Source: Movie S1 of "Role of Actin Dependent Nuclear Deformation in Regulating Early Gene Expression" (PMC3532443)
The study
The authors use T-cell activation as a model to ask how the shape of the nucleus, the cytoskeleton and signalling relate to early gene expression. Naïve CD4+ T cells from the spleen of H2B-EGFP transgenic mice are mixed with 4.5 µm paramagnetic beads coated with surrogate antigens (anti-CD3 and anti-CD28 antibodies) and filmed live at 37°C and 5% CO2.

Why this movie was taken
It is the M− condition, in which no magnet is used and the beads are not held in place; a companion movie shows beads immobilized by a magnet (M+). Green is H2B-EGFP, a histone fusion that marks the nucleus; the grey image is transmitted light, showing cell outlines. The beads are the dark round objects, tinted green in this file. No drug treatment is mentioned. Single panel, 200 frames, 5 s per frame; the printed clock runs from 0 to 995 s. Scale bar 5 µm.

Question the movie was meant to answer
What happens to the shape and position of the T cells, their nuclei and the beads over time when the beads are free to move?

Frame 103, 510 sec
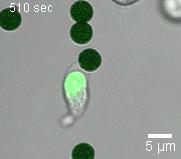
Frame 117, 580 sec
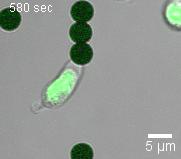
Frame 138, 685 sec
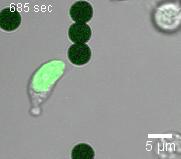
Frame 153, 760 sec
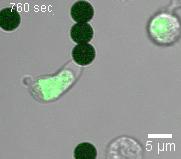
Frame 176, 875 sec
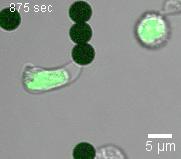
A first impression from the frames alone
Organelle-rich cytoplasm stays on the side away from the anti-CD3/CD28 bead for about 8 minutes, so the cell may hold an antigen contact with inverted synaptic polarity. Frames show granular cytoplasm between nucleus and bead at 480 s. From 510 s it lies behind the nucleus, and it stays at the rear until the final curl, while a clear, nucleus-free neck holds the bead. Established knowledge: in a classical synapse the centrosome, Golgi and many mitochondria move toward the stimulating surface within minutes, whereas crawling T cells keep the centrosome in the uropod. Inference: if the granules mark the centrosome region, this contact is a migratory, kinapse-like one in which front-rear polarity overrides docking of the secretory machinery. A movable or weakly anchored bead might favour this. The notes record where the granules lie but do not discuss what this implies for centrosome polarity.

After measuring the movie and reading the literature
T cell's granular cytoplasm sits opposite the bead
In one filmed T cell, and in the one cell of the companion movie, the visibly granular cytoplasm stays on the far side of the nucleus while a clear neck grips the stimulating bead, much like the normal front-to-rear layout of a crawling T cell; no organelle or centrosome was labelled.

The decisive test, a centrosome or Golgi marker, is missing, and so are a plain-bead movie and a 60 min film. The result is a shape observation in one cell of this movie and one of its companion.

T cells facing antigen usually turn their secretory side, with centrosome and Golgi, to the stimulus; crawling T cells carry these behind the nucleus. Here the bead-bound cell is seen, from about 505 to 970 s, with granular cytoplasm at the tail, nucleus ahead of it, and a clear neck on the bead. Segmented texture is higher at the rear in 18/19, 16/20 and 15/16 frames across 141-160, 161-180 and 181-196, as the neck grows from about 1 to 5 um. The same measure gives 0/6 at 470-495 s, when granules are visibly on the bead side. Against the claim, it is inconclusive between 500 and 695 s (8/16, 13/20), and a cruder disc measure even had the opposite sign there (0/13, 2/20) and at 181-187 (0/7), probably from edges and curling. That early stretch rests on the eye. The rapid swap at 495-505 s coincides with a change of optical section.

The M+ cell looks similar by eye. Its texture mostly agrees, for example 16/16 at frames 71-90 and 111-130, but the masks include neighbours, and discs gave 2/11 at 41-60. This contradicts a need for a loose bead. One bead-free elongated cell also has a granular end.

The simplest account is migratory polarity with the bead at the front. The source paper pictures it without discussing it: Fig 3b, actin at the bead, nucleus, then a DNA-free cap, and an S3 control cell with bead and granular knob at opposite ends, though other bead-touching cells there lack this. Figs 1, 2, 4, S1 and S2 add nothing on organelles, nor does the text.

The nearest paper opened, PMC2276041, maps this order in migrating T cells; naive T cells given chemokine carry the MTOC in the uropod. On anti-CD3 beads MTOC recruitment still rises between 15 and 60 min, so even a distal centrosome here could be merely early.

Verdict: the granule position is confirmed in 1 cell and resembled in 1 more; the centrosome, cause and mechanism are untested. A modest new example of a known layout.

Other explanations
1) Early stage before centrosome docking, about 50%, compatible with the best explanation: on anti-CD3 beads MTOC polarization rises between 15 and 60 min (HIV-infected primary CD4: +40%), and only 59% of infected Jurkat cells (24% with null beads) were polarized at 60 min. A 16.6 min film cannot separate delayed from failed docking.
2) Centrosome at the bead while mitochondria or vesicles stay behind, 20-25%: not excluded by any marker. Against: the neck looks empty.
3) Mechanical exclusion, about 40% as a contributing cause: an actin-filled neck excludes organelles and the nucleus fills the narrow body. For: Fig 3b actin, neck lengthening. Untested.
4) Focus or overlay artefact: under 5% for the sustained rear position (sharp in many frames), about 50% as a contribution to the fast swap at frames 99-102.
5) Dying or unresponsive cell: under 10%; it is motile and strongly deforming.

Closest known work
NEAREST: PMC2276041 (passages opened): in migrating T cells the nucleus is followed by an MTOC compartment and uropod; contrasts this with contact-dependent polarization toward APC. Same order; differs in having markers and no anti-CD3/CD28 bead.
PMC5068534 (passages opened): nearest bead assay; anti-CD3 beads, HIV-infected Jurkat and primary CD4, MTOC at bead increases 15 to 60 min and is incomplete; fixed cells, with marker.
PMC3826749 (passages opened): naive T cells with CCL21, MTOC in uropod; no bead.
PMC5775504 (passages opened): naive human CD4 T cells favour kinapses on stimulating surfaces; centrosome not covered in the passages returned.
PMC2791175 (passages opened): 'perinuclear, distal' centrosome is a scored class in CTL conjugates.
PMC3091878 (passages opened): CD4 T cell mechanics on anti-CD3 beads; organelles not in the passages returned.
PMC2928276 (abstract only): transient TCR activation leaves cells without a uropod, an opposing expectation.
LEFT AS NEW: only a live view, in 1 + 1 cells, of unlabelled granules staying opposite a held anti-CD3/CD28 bead for minutes.

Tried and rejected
Geodesic split with local SD: agrees late but mis-assigns the rear when curled. Fixed discs: wrong-signed with a short neck or a curled cell; reported in full above. Segmented texture on M+: masks leak into neighbours and clock text; used only as weak support beside the eye. Bead-free cells as controls: mostly round or out of focus; one bead-free elongated cell has a granular end by frame 200, so granules at one end are not specific to bead contact. Movable-bead dependence: contradicted by M+. True organelle transport at 490-505 s: not accepted because the optical section changes.

